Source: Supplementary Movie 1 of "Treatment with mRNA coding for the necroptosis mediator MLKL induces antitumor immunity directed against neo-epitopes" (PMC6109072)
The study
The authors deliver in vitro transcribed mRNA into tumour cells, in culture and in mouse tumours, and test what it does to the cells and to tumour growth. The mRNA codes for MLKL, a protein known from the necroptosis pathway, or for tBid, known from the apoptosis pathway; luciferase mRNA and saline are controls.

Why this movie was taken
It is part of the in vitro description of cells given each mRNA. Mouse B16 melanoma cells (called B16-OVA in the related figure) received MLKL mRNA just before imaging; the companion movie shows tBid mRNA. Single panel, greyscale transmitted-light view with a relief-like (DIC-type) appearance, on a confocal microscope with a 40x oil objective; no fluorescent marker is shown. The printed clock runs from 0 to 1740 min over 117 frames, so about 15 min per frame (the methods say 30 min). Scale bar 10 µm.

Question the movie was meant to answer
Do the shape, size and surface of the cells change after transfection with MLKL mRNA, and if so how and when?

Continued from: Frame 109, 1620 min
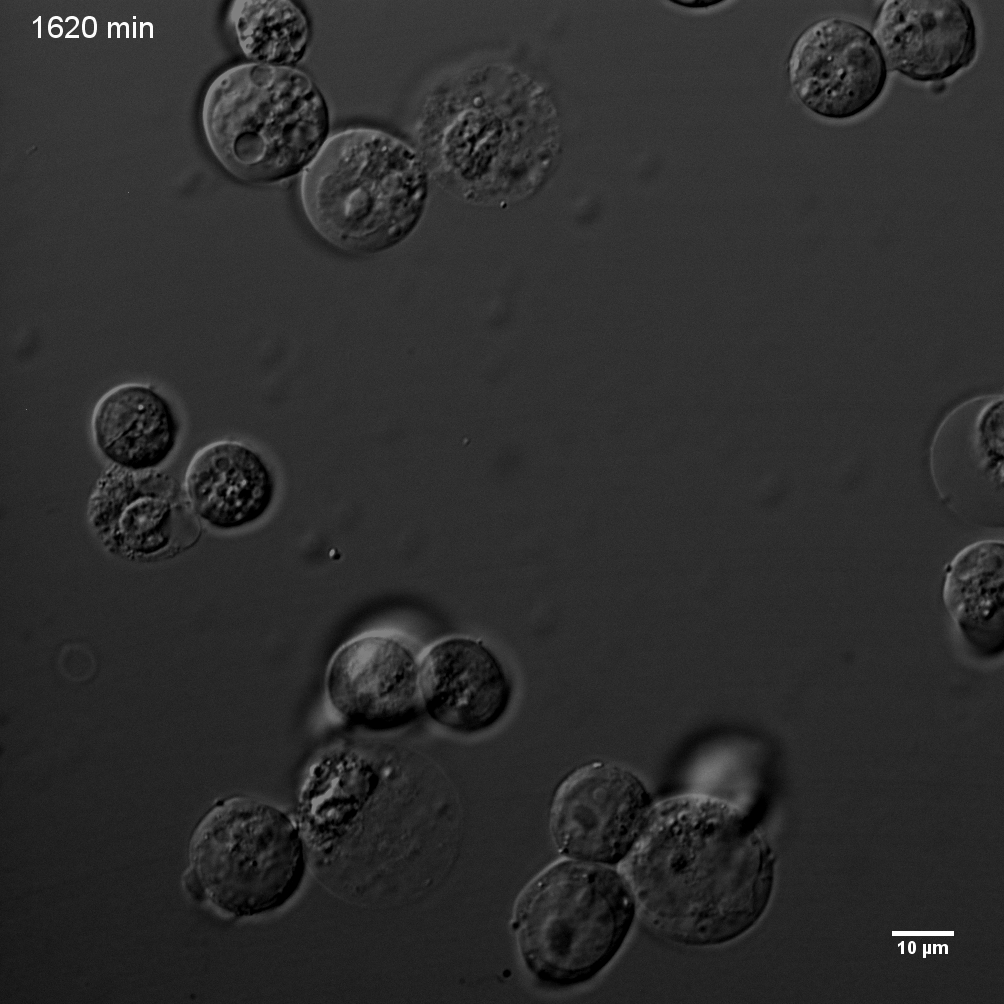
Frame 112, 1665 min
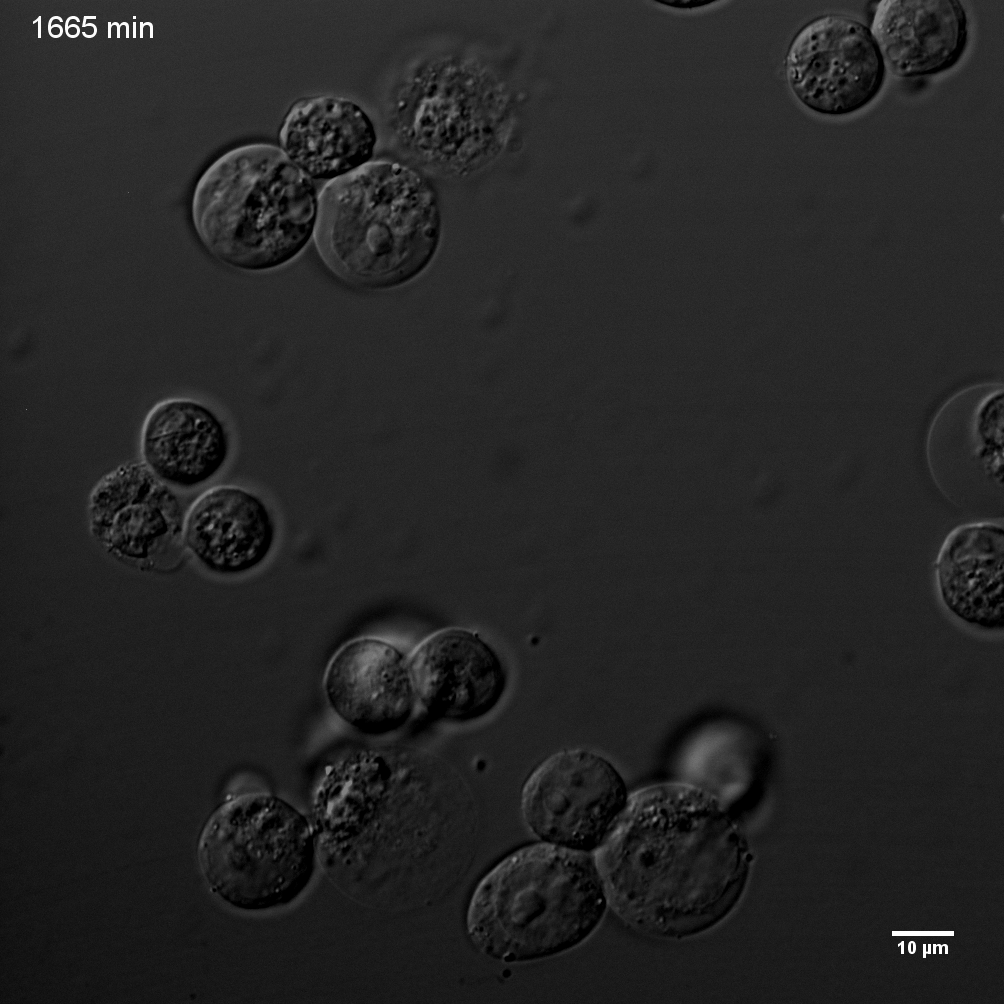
No new cell clearly ruptures in these 45 minutes: badly leaking cells have largely stopped growing, while compact neighbours still repair their surfaces. The long-swollen cell's envelope stays near 26-27 µm, and its once-clear half now holds fine granular material, perhaps organelles spreading out of the clump. The lower-right group's largest cell stays near 24 µm. A spent osmotic gradient would explain the first, but the second still has a granular interior, so cortical tension or partial ion balance may be restraining it.

That group's lower cell changes most. It bulges at 1635 min, tapers to a teardrop by 1650 min, and is a smooth oval about 22 by 18 µm by 1665 min, its nucleus plainly visible. The cortex probably yielded locally and then relaxed; early swelling is possible, but rotation could also lengthen the outline.

The lowest cell's bleb reappears elsewhere, about 8 µm wide, while its body stays near 18-19 µm. The cell below the right-edge envelope blebs at 1650 min and smooths again.

The upper ghost drifts partly out of focus, so its state cannot be judged. MLKL's role remains untested.

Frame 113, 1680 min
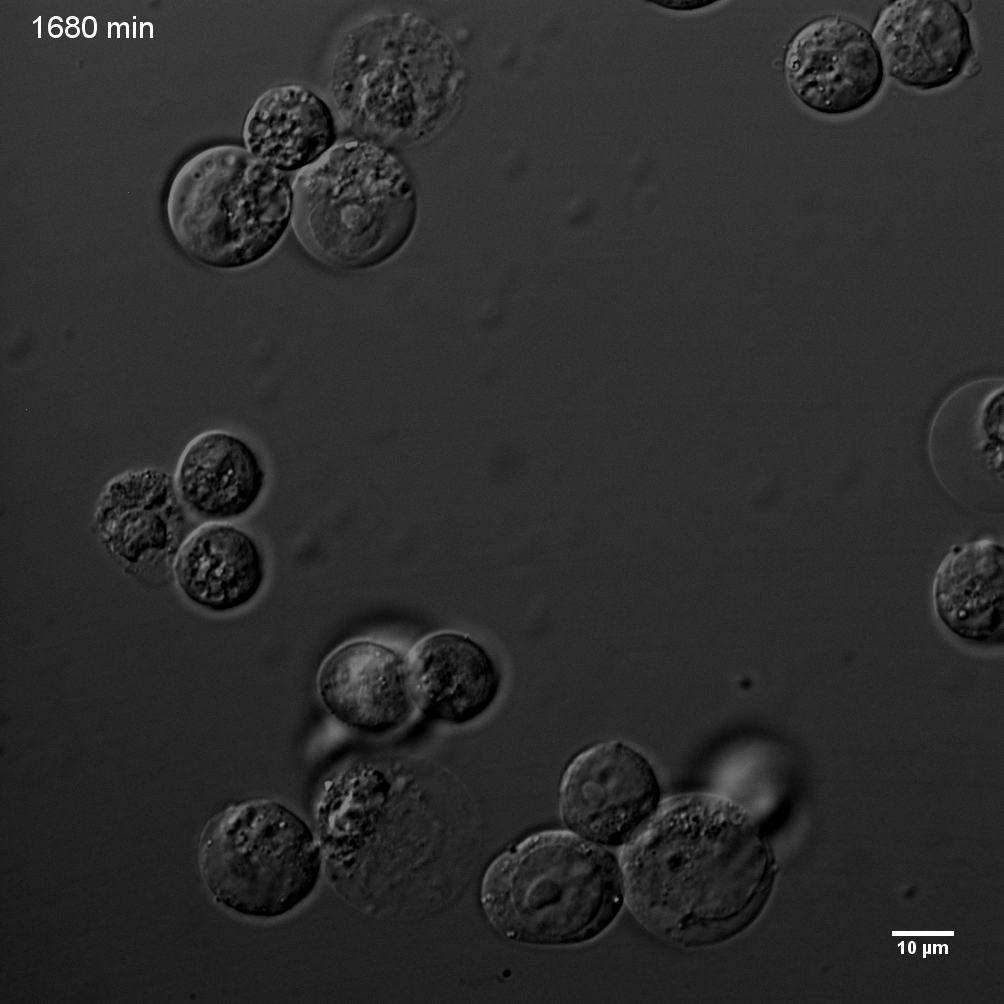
Injury barely advances in these 15 minutes, so failed membranes and working ones still coexist. The lower cell of the lower-right group remains an oval of about 22 by 18 µm, which argues against continued rapid swelling. Its nuclear envelope stays traceable, about 15 µm across, around a body about 5 µm wide that is probably a nucleolus. The nucleus is large but appears intact, and a shallow notch in the cell edge suggests uneven cortical tension or a neighbour's contact.

The lowest cell loses its bleb and stays near 18-19 µm, consistent with another cortical retraction, although a focal shift could hide it. Small blebs fringe the upper-right pair without clear swelling.

The long-swollen envelope holds at about 26-27 µm and the group's largest cell at 24-25 µm. The upper ghost sharpens again at about 21-22 µm, so its blurring was focal rather than dissolution. MLKL's role remains untested.

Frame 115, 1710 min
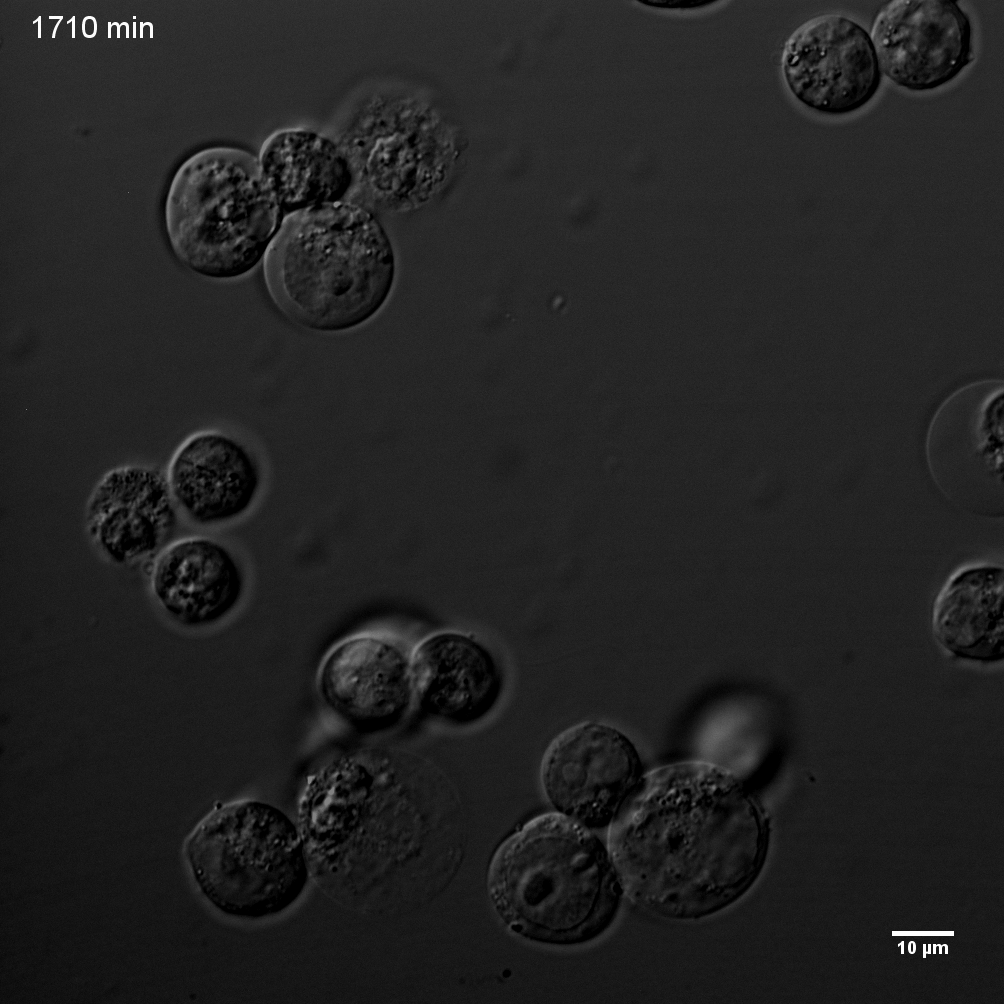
The lower cell of the lower-right group loses its oval shape, going from about 22 by 18 µm to nearly round at about 21 µm. Fluid entry could be filling it out, but cortical tension or rotation would do the same, and one diameter does not give volume. Its nuclear envelope stays traceable around a now darker, sharper nucleolus, so the nucleus has not visibly collapsed. The group's largest cell stays near 25 µm, so any swelling remains slow.

In the upper group, the small granular cell wedges between its larger neighbours and flattens the left one, showing that these cells can still deform. The pale lower cell stays near 20-21 µm with a clear crescent along its edge; given the large nucleus it probably contains, this may be cytoplasm beside the nucleus rather than diluted cytosol. The ghost moves with the group.

The lysed left-group cell, now about 15 µm wide, shows no clear bubble, perhaps lost or out of focus. The lowest cell turns angular without abrupt swelling, and blebs on the upper-right pair largely subside. The long-swollen envelope holds at about 26 µm.

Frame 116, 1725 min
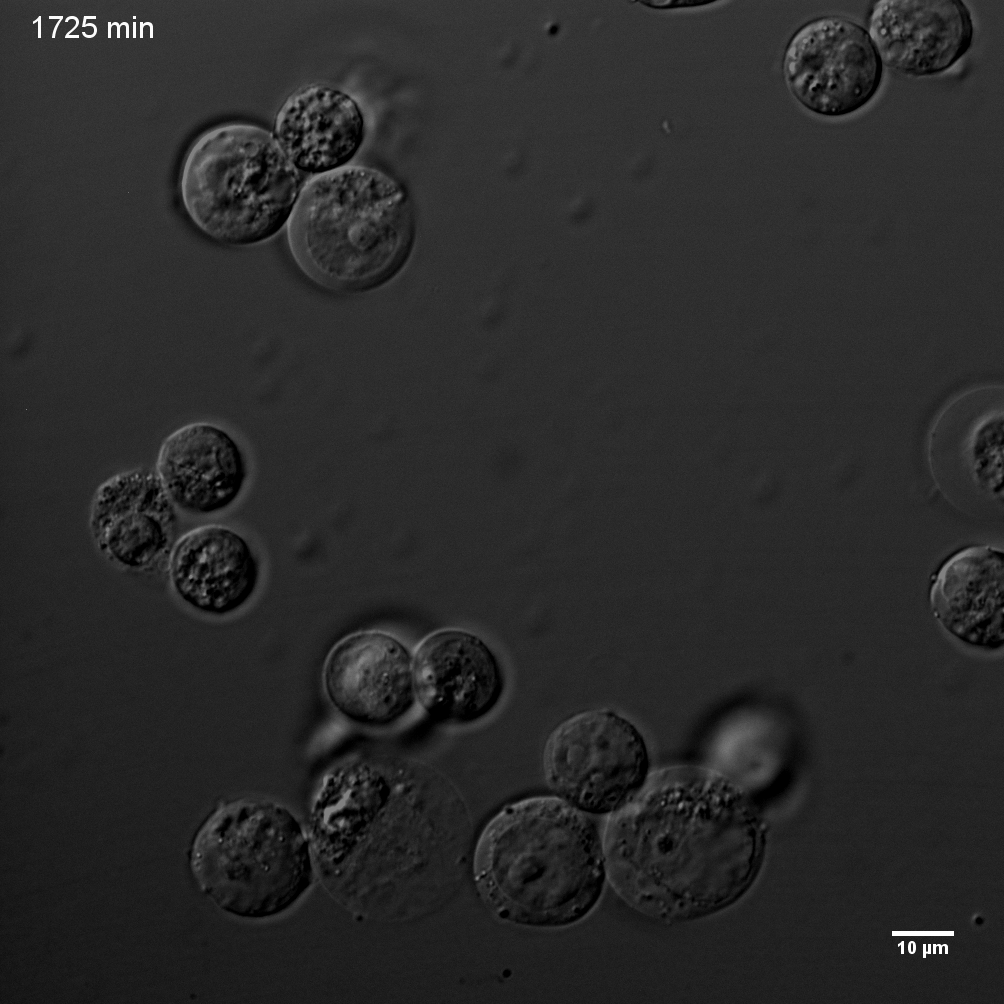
Cell volumes barely change over these 15 minutes. The living cells mainly round up, and no new rupture is visible. In the upper group, the small granular cell slides out from between its neighbours, and the left cell it had flattened springs back to a circle about 19 µm across. That recoil suggests its cortical tension and membrane still work. The pale lower cell stays near 20 µm with its crescent, beside what is probably a large nucleus, while the ghost blurs again and cannot be judged.

The lower-right group's lower cell stays round at about 21 µm with a traceable nuclear envelope, so its earlier oval did not lead to rapid swelling. The largest cell holds near 25 µm. A smooth contour inside it, enclosing a dark nucleolus-like body, now shows that much of its pale interior is probably nucleus, with granular cytoplasm crowded outside; its margins alone do not prove that fluid has gathered there.

The lowest cell loses its angles, while the lysed left cell and the 26 µm envelope are unchanged. MLKL's role remains untested.

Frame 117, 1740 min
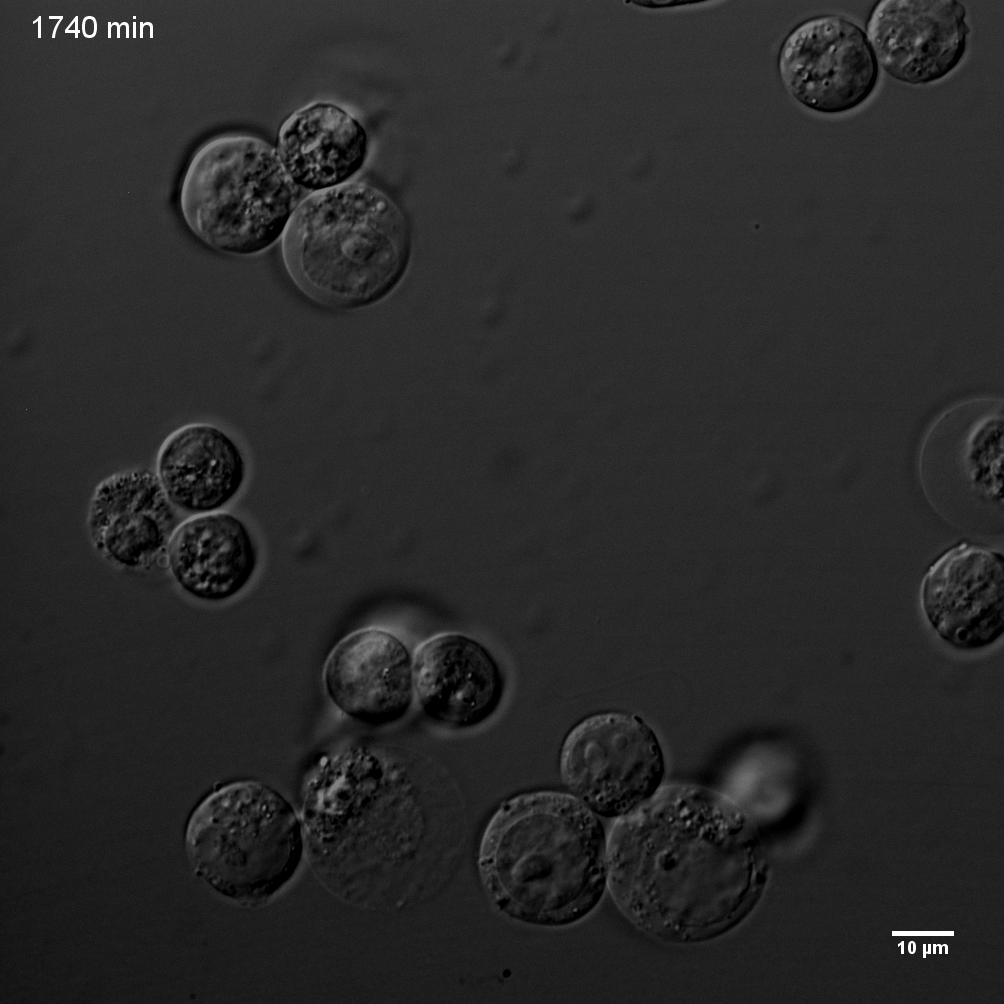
The movie ends with melanoma cells at very different stages of membrane control, and the last 15 minutes bring no rupture and little rearrangement. The lower-right group's largest cell stays near 25 µm. Its coarse granules still form the cap on one side that they have held since about 1590 min, and the smooth pale area beside them contains a nucleolus-like body, so it is probably a large nucleus rather than diluted cytosol. The long-swollen cell differs: its organelles are packed to one side of a 26 µm envelope whose faint contents look washed out, as in the right-edge envelope.

The group's lower cell stays near 21 µm with a sharply traced nucleus about 16 µm across and one large nucleolus. The upper group's pale cell shows a similar inner contour around a nucleolus-like body, so its crescent is probably cytoplasm beside a large nucleus.

Small blebs roughen the far upper-right cell, while the lowest cell stays smooth at about 19 µm, up from 15-16 µm near 1050 min, so even this repairing cell has slowly enlarged. Overall, late swelling and collapse resemble necrosis, but without controls or MLKL readout the cause remains open.

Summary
MLKL mRNA must be translated before its protein can act. In natural necroptosis, active MLKL perforates the plasma membrane, water follows sodium inward, and the cell swells and lyses. At 0 min these melanoma cells are granular and sharply bordered, with spikes linking many to the substrate and neighbours. Over the next 10-12 hours they spread, contract and bleb, but repeatedly restore smooth surfaces, so cortex and volume control mostly hold. By about 900 min most have rounded up and lost their extensions.

The first convincing swelling comes at 945-1020 min, when one cell widens from about 20 to 23 µm around clumped granules. Its pale envelope later holds near 26-27 µm, probably because its osmotic gradient is spent. A left-group cell turns pale by 1440 min, coarsely granular by 1485 min, and shrinks from about 21 to 17 µm by 1590 min, probably after lysis. An upper-cluster cell swells to about 22 µm, then becomes a ragged ghost between 1545 and 1560 min. At 1740 min compact cells still sit beside ghosts, so injury is asynchronous.

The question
Yes, the cells change, but the movie answers only partly. Shape: attached, spiky cells (0 min) become mostly round (615-1305 min). Surface: blebs come and go from about 270 min, many reversibly (450-510, 600-615, 1245-1305 min). Size: some cells swell from 945 min onward, becoming pale, with organelles pushed to one side (1395, 1740 min); two swell, then lose their smooth edge (1470-1485, 1545-1560 min). The lowest cell grows slowly from about 15.5 to 19 µm (1050-1740 min). Others scarcely enlarge.

The late changes resemble necrosis more than apoptotic shrinkage. Drift and focus break some cell identities, the moment of rupture is never seen, and without a control, viability dye or MLKL readout, the movie cannot assign the cause.

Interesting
1. Cells repeatedly bleb and recover, notably the lowest cell (1245-1305 min), which still widens by about a fifth. Cortex probably re-forms under each bleb; membrane repair, including the ESCRT-III shedding known to delay MLKL killing (PMC9622947), might also contribute. Recovery is fairly certain, its mechanism is not. Image F-actin, CHMP4B and calcium, with control mRNA.

2. Pale envelopes keep a nearly constant size with organelles packed to one side (1395-1740 min), and fine granular material later enters the clear half of one (from about 1560 min). Cytosol may leak through holes while the membrane stays continuous, after the cytoskeleton fails. The layout is clear, the permeability a guess. Add dextrans of graded size, a membrane dye and propidium iodide.

3. The left group's cell enlarges internal compartments from about 5 to 11 µm (1140-1410 min); they vanish by 1425 min, one frame before it pales. Vacuolation might precede membrane failure, through endolysosomal stress or uptake of the transfection material. The order is fairly clear, and growth from small peripheral compartments argues against a nucleus, though an engulfed body remains possible. Label nuclei, LAMP1 and fluid-phase dextran, and compare mock transfection.

